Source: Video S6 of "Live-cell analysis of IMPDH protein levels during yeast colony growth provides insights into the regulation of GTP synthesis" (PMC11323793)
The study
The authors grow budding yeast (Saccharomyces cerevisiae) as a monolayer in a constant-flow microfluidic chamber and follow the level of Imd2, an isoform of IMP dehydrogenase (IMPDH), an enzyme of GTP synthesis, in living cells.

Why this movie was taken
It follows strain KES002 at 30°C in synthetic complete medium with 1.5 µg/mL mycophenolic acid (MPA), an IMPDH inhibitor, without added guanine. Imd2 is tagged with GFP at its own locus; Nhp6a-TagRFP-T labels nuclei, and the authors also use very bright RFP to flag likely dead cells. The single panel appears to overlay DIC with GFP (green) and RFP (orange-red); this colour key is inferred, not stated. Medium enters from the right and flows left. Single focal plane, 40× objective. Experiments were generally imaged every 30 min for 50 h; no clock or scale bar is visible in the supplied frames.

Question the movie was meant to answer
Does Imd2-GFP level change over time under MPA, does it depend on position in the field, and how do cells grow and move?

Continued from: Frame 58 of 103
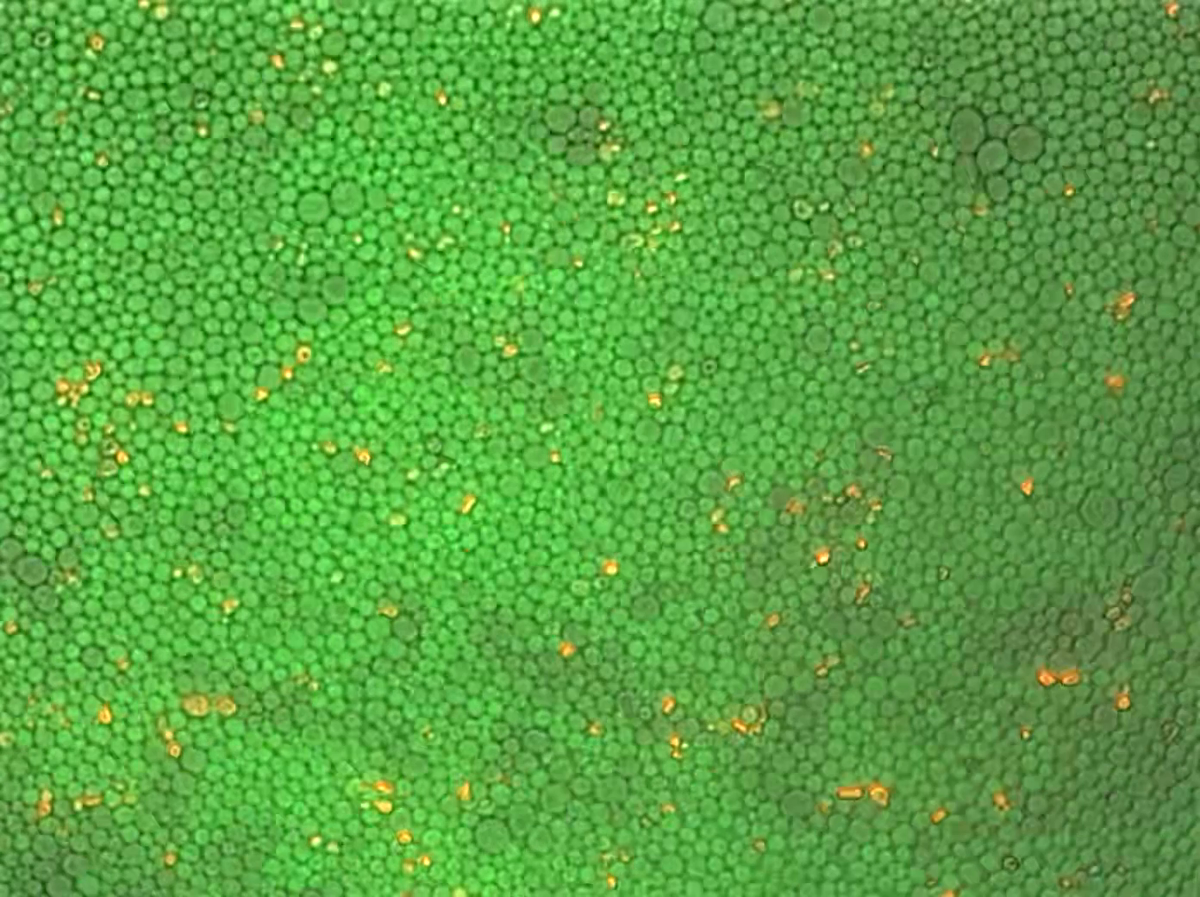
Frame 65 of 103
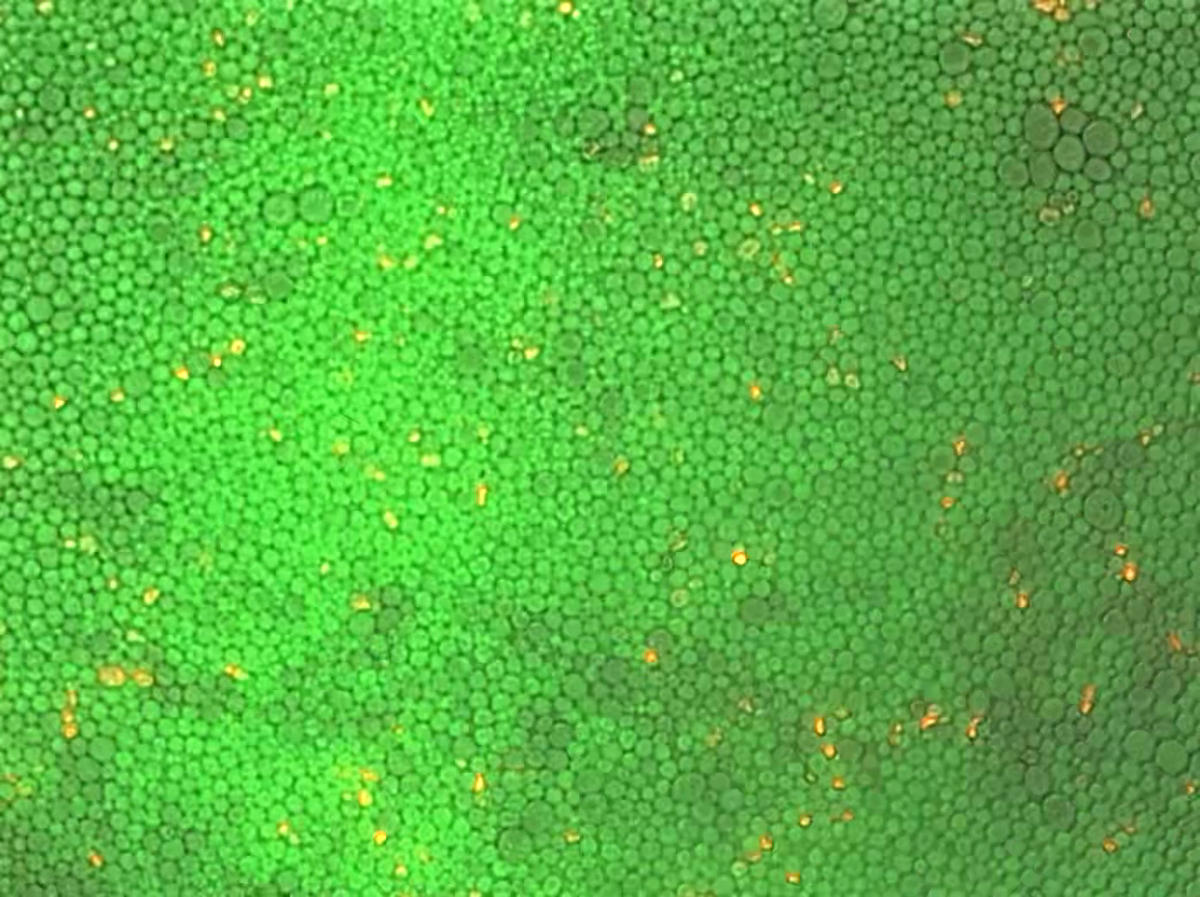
The yeast midway and just downstream raise Imd2-GFP further, while inlet cells stay comparatively dim, strengthening the position dependence. This fits crowded upstream cells depleting the medium. Cells at the far-downstream edge are dimmer than the bright band, however, so depletion along the flow cannot explain everything. The band lies close to the near-stationary zone from which growth pushes the layer apart, where cells linger and are squeezed from both sides, so local crowding may matter as much as position; uneven illumination or overlapping cells could contribute.

RFP-bright dead cells separate along the flow by about 1.4- to 1.6-fold in some 3.5 h. Tracer spacing widens less on the downstream side than toward the inlet, tentatively suggesting slower division there. Slower dilution would then help Imd2 accumulate, but it cannot alone account for the brightening without continued synthesis.

The oversized, Imd2-poor inlet group gains one or two members, at least one of them an already enlarged neighbour pushed against it, while the group is still carried slowly toward the inlet. Two conspicuous RFP-bright pairs are pushed out toward the inlet, so fewer dead cells in view need not mean fewer deaths.

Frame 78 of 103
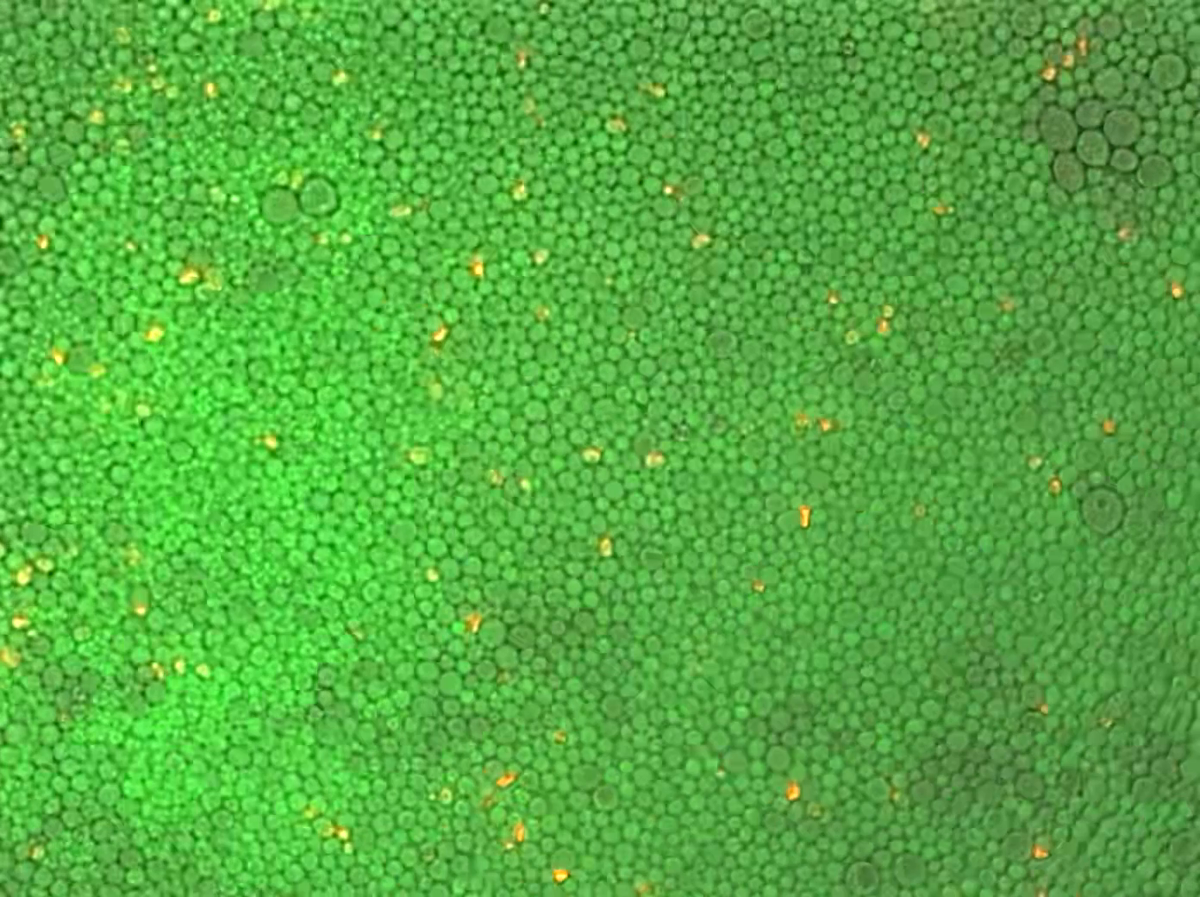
The yeast midway along the flow now reverse their late Imd2 rise. Imd2-GFP holds through about frame 71, then falls; the bright band retreats from its inlet side first and dims toward the downstream side. One conspicuous dead cell starts within the band and travels toward the inlet, ever faster, ending among dim neighbours, so high Imd2 follows position more than descent. Carriage out of the band cannot be the main cause of its fading, however, because the signal also drops around a dead cell that stays almost still within it. Local conditions or cell overlap must have changed. Cells become easier to resolve as the band dims, so reduced crowding or overlap may explain part of the loss.

Cells near the inlet meanwhile brighten by roughly a fifth, so the contrast along the flow shrinks from both ends. Cells pushed there still carrying Imd2 from the band could contribute.

Another dead cell sits still until about frame 69, then moves inletward, so the near-stationary zone has shifted downstream. Tracers still spread less on its downstream side.

The oversized, Imd2-poor cells near the inlet barely move while cells push toward them, perhaps because they are wedged against the chamber ceiling; such cells are poor growth tracers. RFP-bright cells are fewer, at least partly through export.

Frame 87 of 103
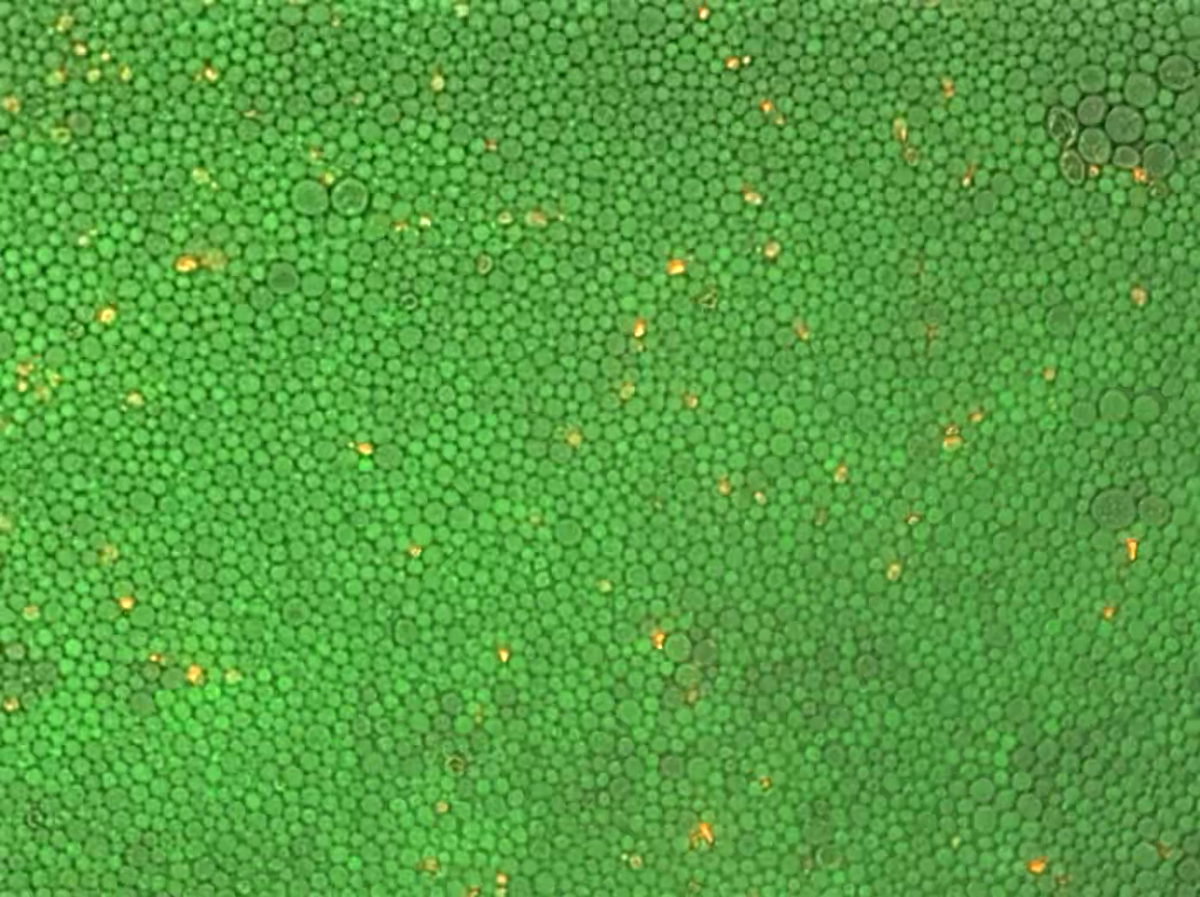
The yeast midway and downstream lose most of their extra Imd2-GFP, leaving a moderate signal and only a weak gradient along the flow. The fall is fastest up to about frame 83, then slows.

Formerly crowded cells become rounder and individually resolved as the signal drops. Probably some stacked cells settled into one layer or were carried away, reducing both pooled light and local nutrient depletion. The signal falls less than growth alone would dilute it, so synthesis may have eased but must have continued; overlap prevents separating these effects fully.

Dead cells separate along the flow by about 1.7-fold just inletward of the stationary zone, but only 1.2- to 1.4-fold nearer the inlet, over some 4.5 h. Growth continues, though unstacking could inflate the first figure. In the oversized inlet group, two cells turn crumpled and dark-rimmed, probably dying.

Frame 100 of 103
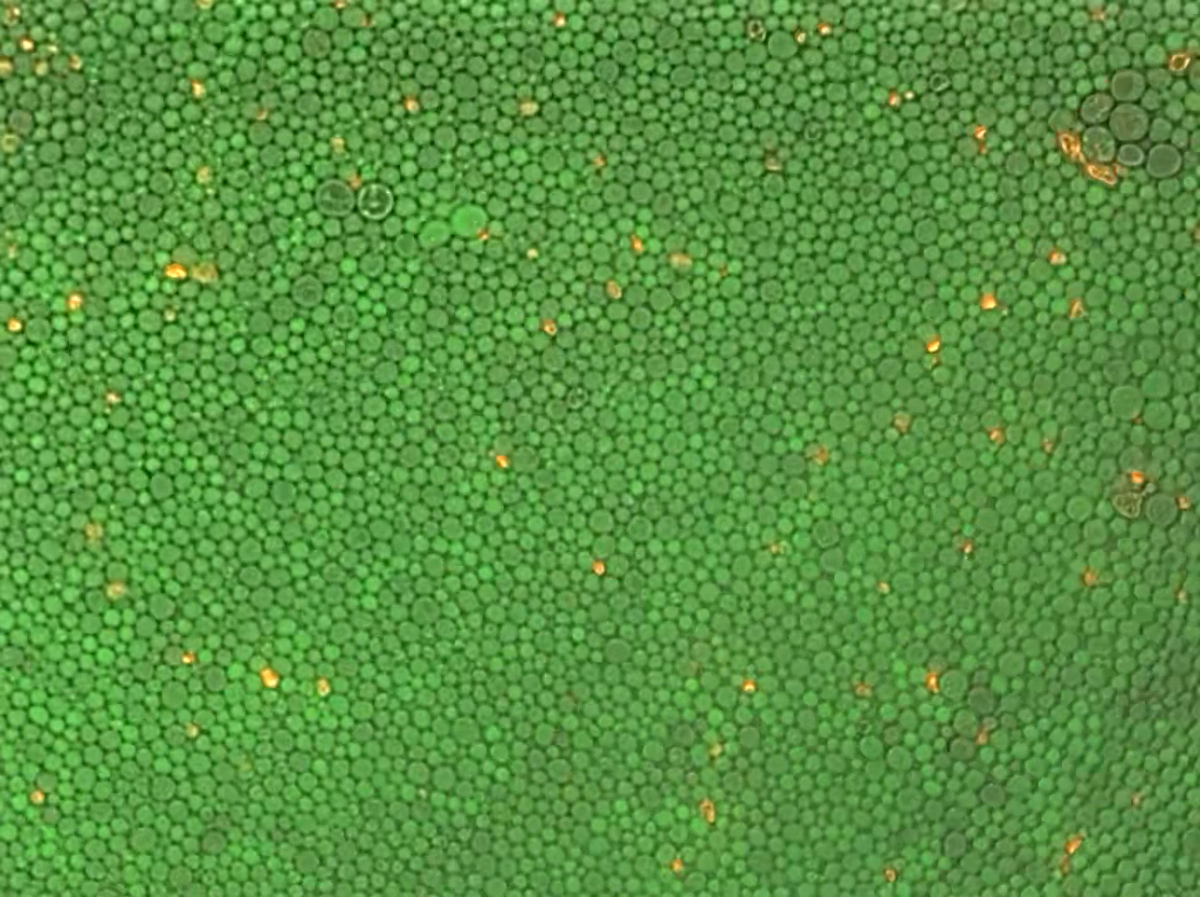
The yeast settle into a moderate Imd2 state and keep growing, but more slowly. Imd2-GFP declines by only about a fifth and stays marginally higher downstream, so synthesis must replace much of what growth dilutes, with no sign that the late rise returns. Around a near-stationary dead cell near the downstream edge, most of the layer is pushed toward the inlet. Dead tracers separate along the flow mostly by about 1.4- to 1.6-fold in some 6.5 h, and less near the inlet, compared with nearly twofold in about 4 h earlier. Slower division is the likely cause, perhaps from prolonged drug exposure or crowding, although unstacking may have inflated the preceding estimate.

The crumpled cells in the oversized inlet group turn RFP-positive, confirming that they were dying. A third enlarged cell beside them follows the same course, and a member of another oversized inlet pair collapses. Elsewhere, an Imd2-rich cell enlarges in place from about frame 87, gaining nearly half its diameter in some 5 h, and brightens while its surroundings dim, next to a second large bright cell. It is probably growing without dividing, though rising into the focal plane could add to the change. Great size therefore does not by itself mean low Imd2.

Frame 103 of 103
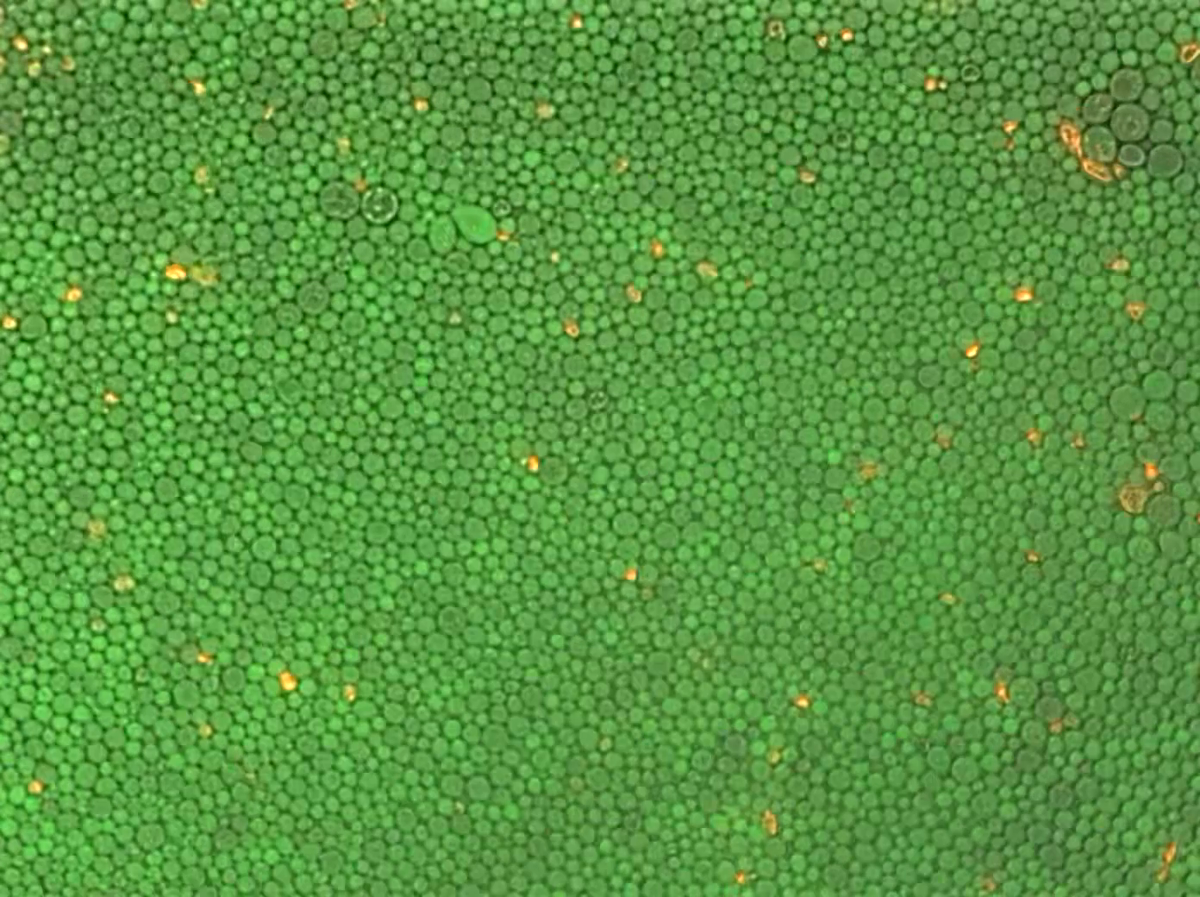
The yeast end the movie in a moderate Imd2 state, still growing but slowly. Dead RFP-bright tracers barely move near the downstream edge and travel progressively faster toward the inlet, so cells throughout the layer still add to the push. Tracers separate along the flow by only about 5% in 1.5 h, roughly half the average pace of the preceding interval. This underestimates division if cells stack or are swept away.

Imd2-GFP shows no clear change and stays slightly higher downstream. With so little dilution, modest synthesis could maintain it. Induction under MPA has thus lasted to the end, whereas the strong position-dependent rise was temporary.

The oversized inlet cell that had collapsed turns RFP-positive, again placing strong RFP after visible decline. The very large Imd2-rich cell lengthens while neighbours slide past, through growth or squeezing. The nearby oversized inlet group stays almost fixed, consistent with cells wedged in the chamber.

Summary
MPA blocks IMPDH. Falling GTP is known to switch *IMD2* to its productive start site, making an MPA-resistant isoform (PMC3325174). At the usual 30 min spacing, the founders bud from the start, and Imd2-GFP becomes visible by about frames 6-7 (3 h). It then stays high while cells divide, so synthesis must outpace or match dilution. Sparse cells in companion films without MPA show no such early rise, so it depends on the drug. Imd2 probably helps sustain growth, but no film here lacks it.

Budding pushes the cells into a sheet that closes soon after frame 50 (about 25 h), much later than in the companion films without MPA. Growth within the layer drives cells out both ways along the flow. From about frame 58 to 71 (28-35 h), midway and downstream cells raise Imd2 further while inlet cells stay dimmer. That extra signal falls mostly by frame 83 (41 h), as crowded cells become individually resolved. The layer ends (51 h) moderately Imd2-positive and growing more slowly. RFP-bright dead cells remain a minority throughout.

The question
The movie answers this largely. Imd2-GFP clearly changes over time: near absent in frame 1, induced by frames 9-22, highest around frames 65-71, and moderate by frame 103. Position matters, but temporarily: there is no clear flow gradient early, a band is bright midway and downstream in frames 58-78, close to the zone where the layer stands still, and only a slight downstream excess remains at the end. A similar shading toward the inlet in an untreated film means that excess may be partly optical. Depletion of the medium by upstream cells could explain the band, but cell overlap and uneven illumination are not excluded. Growth and movement are clear: cells divide throughout the layer and push one another passively, as dead-cell tracers show.

Companion films separate two rises. Crowded untreated cells also gain Imd2 late, most of all downstream, whereas guanine-fed cells do not, so the late rise fits GTP shortage under crowding. A second MPA film keeps its late rise across the field and loses little of it, so the collapse seen here is not a general effect of the drug. Absolute brightness should not be compared between films, because their display scaling may differ.

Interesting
Some oversized cells stay Imd2-poor, even a pair inside the bright band (frame 78), and several later collapse. They may keep enlarging without dividing because Imd2 induction fails, or poor health may cause both. The association is fairly secure, but its cause is not: one Imd2-rich cell also grew very large in place (frames 87-98). Test with lineage tracking, ploidy measurement and forced Imd2 expression.

Several cells lose Imd2-GFP and become dark-rimmed before strong RFP appears. RFP may mark late death, with GFP lost through leakage or acidification. I am moderately sure of the order. Test with a membrane-integrity dye, a pH sensor and faster imaging.

The late Imd2 rise collapses as crowded cells become resolved (frames 71-87), even around a nearly stationary dead cell. Unstacking may restore nutrients or simply remove pooled light; I cannot tell which. Test with z-stacks, a constitutive fluorescent control, altered flow and added guanine.

